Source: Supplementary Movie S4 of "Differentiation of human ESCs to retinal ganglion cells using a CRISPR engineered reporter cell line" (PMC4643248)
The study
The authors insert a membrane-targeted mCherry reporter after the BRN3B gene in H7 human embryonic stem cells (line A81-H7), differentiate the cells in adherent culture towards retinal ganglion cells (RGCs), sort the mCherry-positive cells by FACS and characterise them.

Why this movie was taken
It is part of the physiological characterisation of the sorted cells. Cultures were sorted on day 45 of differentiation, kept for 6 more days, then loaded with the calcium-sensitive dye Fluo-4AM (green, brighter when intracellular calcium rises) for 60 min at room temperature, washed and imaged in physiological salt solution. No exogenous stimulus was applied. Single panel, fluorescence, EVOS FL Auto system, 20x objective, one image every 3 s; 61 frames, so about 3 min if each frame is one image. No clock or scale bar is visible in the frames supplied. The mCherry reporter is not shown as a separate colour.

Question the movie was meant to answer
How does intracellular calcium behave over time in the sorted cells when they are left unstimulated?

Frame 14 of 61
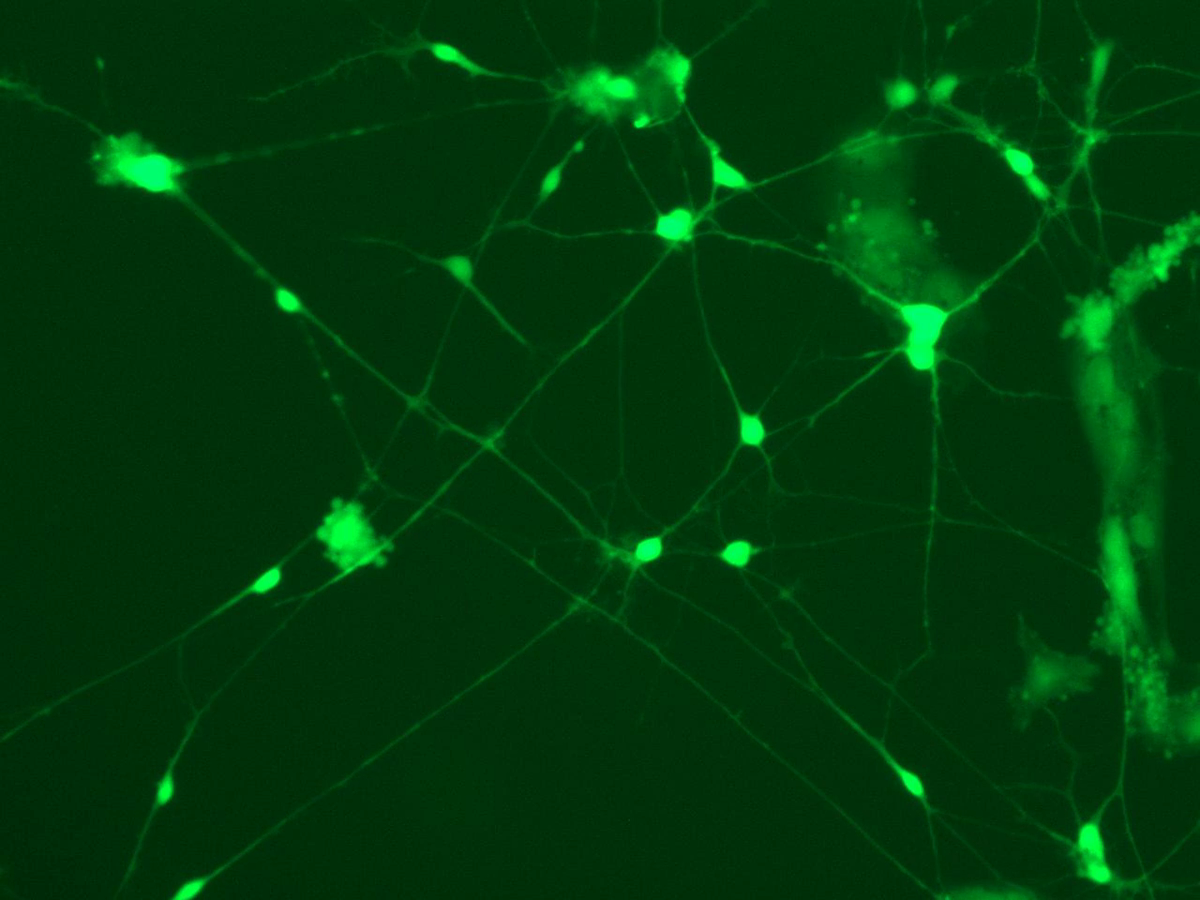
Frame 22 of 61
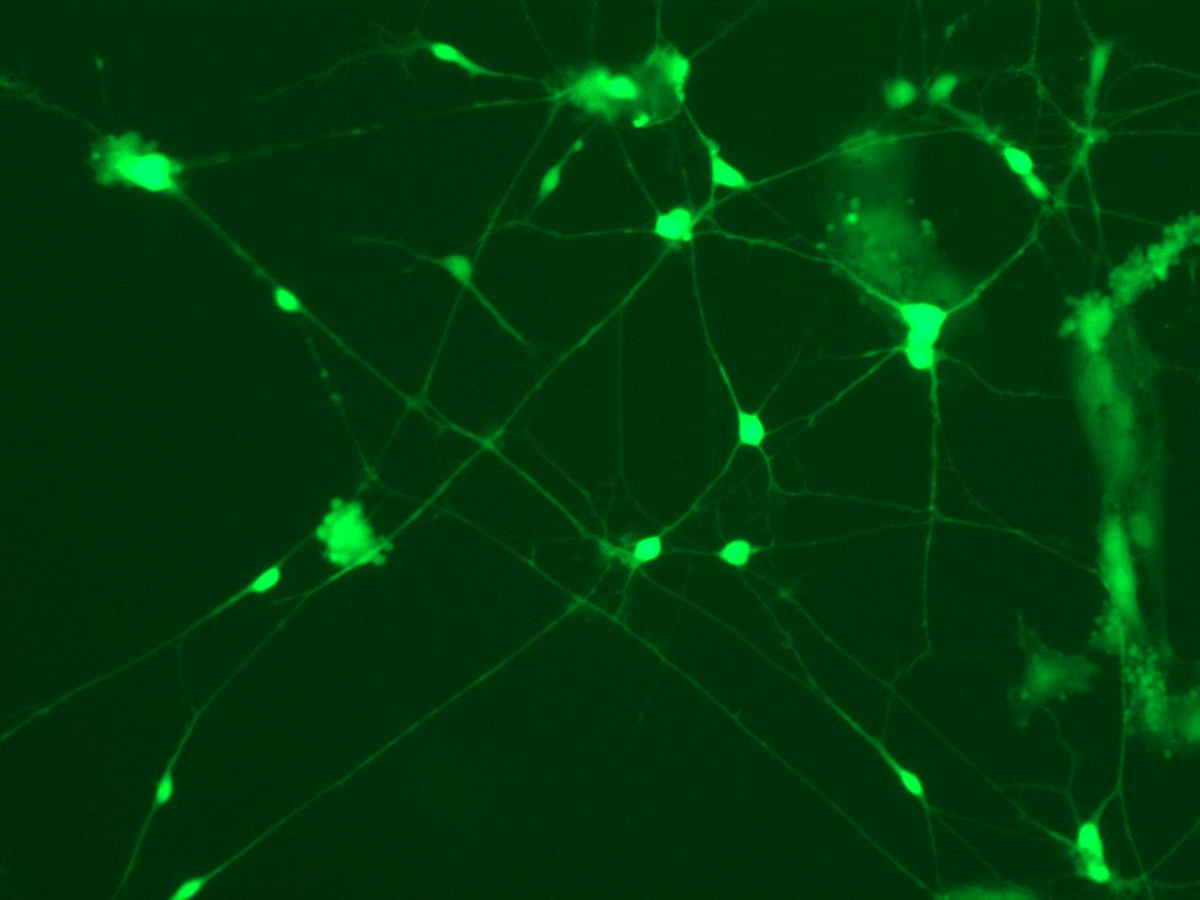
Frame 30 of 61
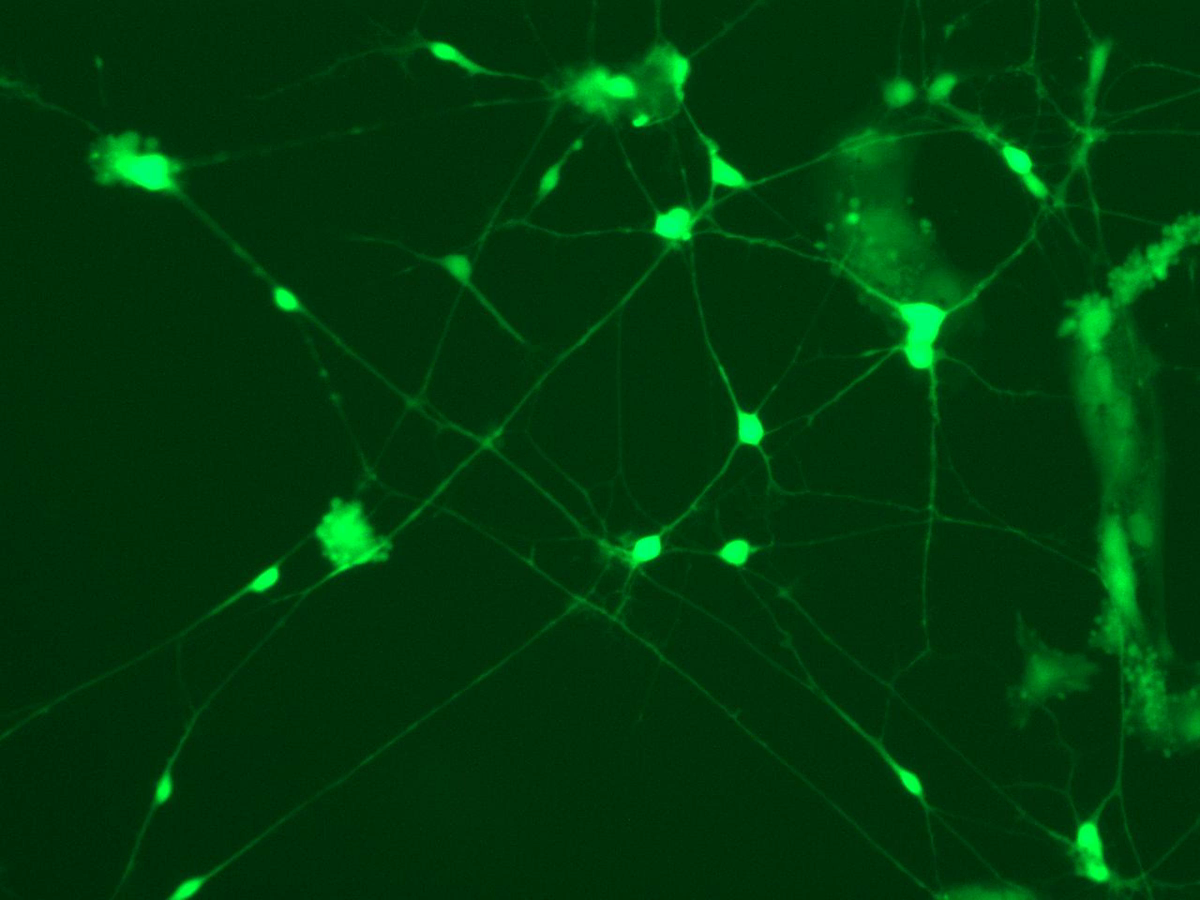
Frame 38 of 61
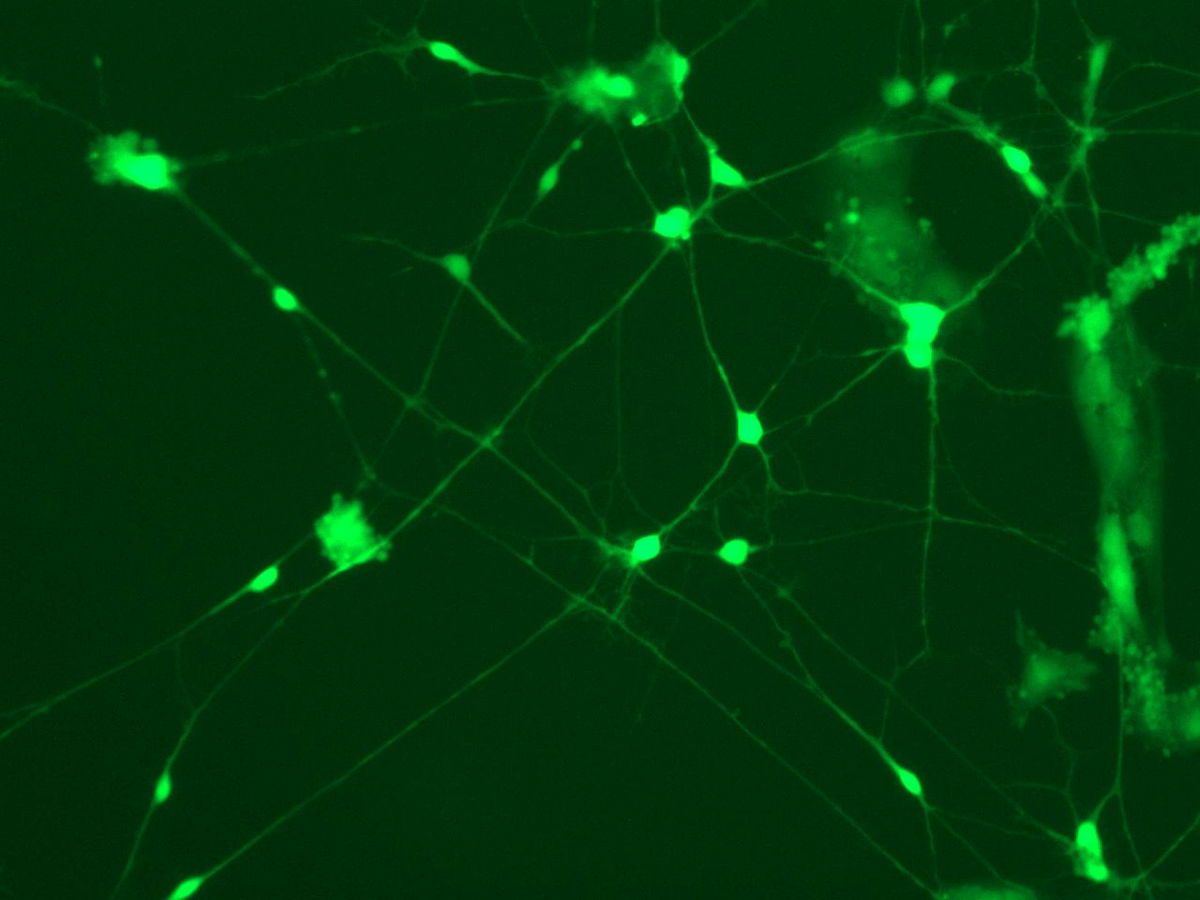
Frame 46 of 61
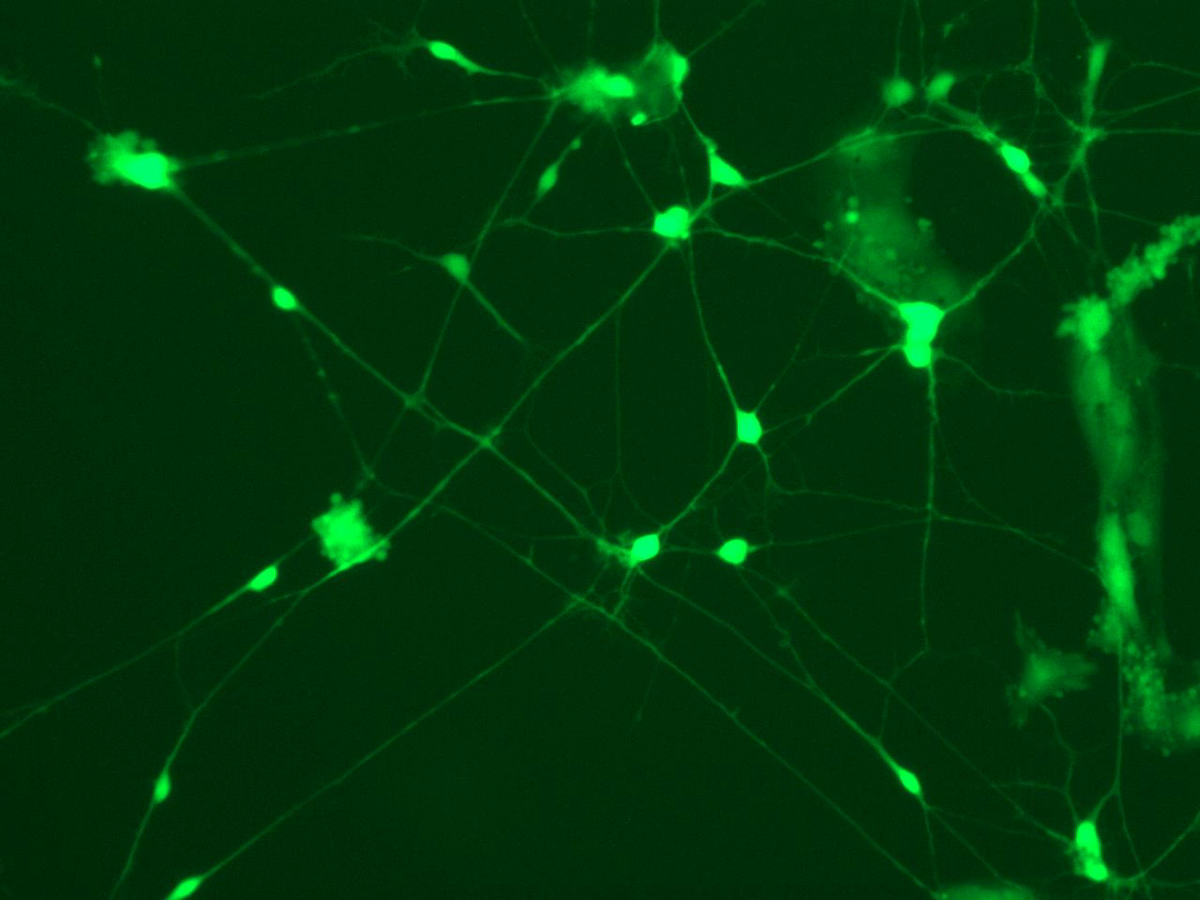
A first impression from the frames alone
Two loose clusters of activity about 85 s apart, possibly a slow, sparse network event. Seen, from the burst times in the notes: the pair's link, the small neuron, the second aggregate, the single neuron and the upper aggregate rise at about 33, 36, 39, 42 and 48 s. The single neuron, second aggregate, upper aggregate and pair's link rise again at about 123, 126, 129 and 132 s. The clear aggregate bursts are almost confined to these two windows, 81 to 87 s apart, with the second aggregate first each time. The second aggregate also rises weakly near 156 s and was fading at the start. Known: developing retina has correlated activity with silent intervals often about a minute or longer. Inference: a test for near-simultaneous firing would miss recruitment spread over 9 to 15 s. A weak synaptic, diffusible or gap-junction influence could raise the chance of firing in several cells without a compact wavefront. The grouping was noticed afterwards, rests on two occurrences, and includes cells that also fire alone, so chance remains a serious explanation.

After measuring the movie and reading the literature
Apparent paired activity clusters probably chance overlap
Lab-grown human retinal neurons each burst spontaneously at their own times, and once a neuron seen in several places is counted only once, the two moments of crowded activity are not clearly more than chance, although a weak link between a few cells cannot be excluded.

The sorted cells burst spontaneously and most of the first reader's burst times are right. Maps of frame-to-frame increase show whole neurite arbors lighting within one 3 s interval. The left aggregate fires at frames 14 and 43, weakly at 53; the upper aggregate at 17 and 44; the small neuron at 13; the pair link at 12 and 45; the single neuron at 15. Only three of the five named units have clear onsets in both windows. The single neuron fires mostly between them, the pair link also at 6, 20 and 29.

Does activity cluster? The answer depends on what counts as one cell, and this weakens any firm conclusion. With automatic onsets in 16 regions, clustering exceeds shuffled trains (p about 0.01), and a threshold-free version on 14 units gives 0.02-0.06. But several regions see the same neuron: at frames 17 and 44 the upper aggregate's arbor runs to the central junction and beyond, crossing other regions. After assigning such onsets to one unit, three of 16 units fire in both windows and p is 0.09-0.27 across thresholds and windows. This cleaning itself removes coincidences, so it leans toward the null. My earlier hand-curated list gave p = 0.62-0.84, which I now regard as too reassuring.

Choosing the best two 18 s windows afterwards gives four cells firing in both, against 4.45 in shuffled trains (curated list). The test finds events shared by eight of 16 cells in more than 90% of trials, but events shared by five in only about a third. A broad network event is therefore unlikely; coupling of a few cells is open.

The leading candidate is left before upper aggregate, by 9 and 3 s. That pair reaches the lowest possible p, 0.017, but so do seven other ordered pairs, and 16 of 182 pass 0.05 where about nine are expected. Kymographs show separate arbors, not one travelling wave.

Movie S6 has one clearly repeating neuron, so it cannot test grouping. The paper reports spontaneous transients but nothing found on timing between cells, and Figures 3, 6 and 7 plot no calcium. Young human cerebral cultures also show mostly individual transients with a few small synchronized groups (PMC6739638). Mechanism is untested here. By inference, independent bursting with overlap is the likeliest reading; longer recordings with blockers would decide.

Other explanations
1. Weak coupling among two or a few cells, foremost left to upper aggregate (about 18%). For: left leads upper in 2 of 2 upper bursts; summed-lead test p = 0.017, the lowest possible with 59 shifts; axons run together for part of their length. Against: 16 of 182 ordered pairs reach p <= 0.05, about 9 expected, and eight share the same lowest value; best-single-lag test p = 0.12; the left's third event has no clear upper follower.
2. Slow event recruiting half or more of the cells (about 4%). Against: 3 of 16 cleaned units in both windows; good power at that size.
3. Gain, haze or drift making the clusters (about 2%). Gain steps lie outside both windows; a faint field-wide haze at frame 41 is real, but clustering before cleaning survives local background subtraction.
4. A single intracellular wave between the aggregates (about 1%). Against: the direct neurite has separate segments with separate onsets and a quiet middle.

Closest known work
PMC6739638 (passages opened) is nearest: human cerebral-organoid neurons after dissociation, Fluo4-AM; at 16 days almost all transients individual with only some small synchronized groups, synchronized bursts by 30 days. Same: young human stem-cell neurons, mostly individual transients. Differs: cerebral, dense, faster sampling. Nothing is left as established new; a two-cell lag in sorted RGCs would be, if repeated.
PMC9988258 (passages opened): embryonic retinal waves needing gap junctions and nicotinic receptors, in whole retina.
PMC6508742 (abstract only): model of gap-junction stage I waves.

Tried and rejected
Hand-curated onsets as the main test: demoted, because automatic lists gave lower p values. Uncleaned automatic units as evidence for clustering: not accepted, since several regions see the same arbor, but reported. Falling activity over time as the source: not supported, 12, 14 and 12 onsets in successive thirds, and a +/-30 s jitter null agrees with the shift null. Gain steps: outside the windows. Slow axonal wave: rejected by kymographs. NMF unit extraction: failed once, then mixed co-firing cells. S6: too sparse.

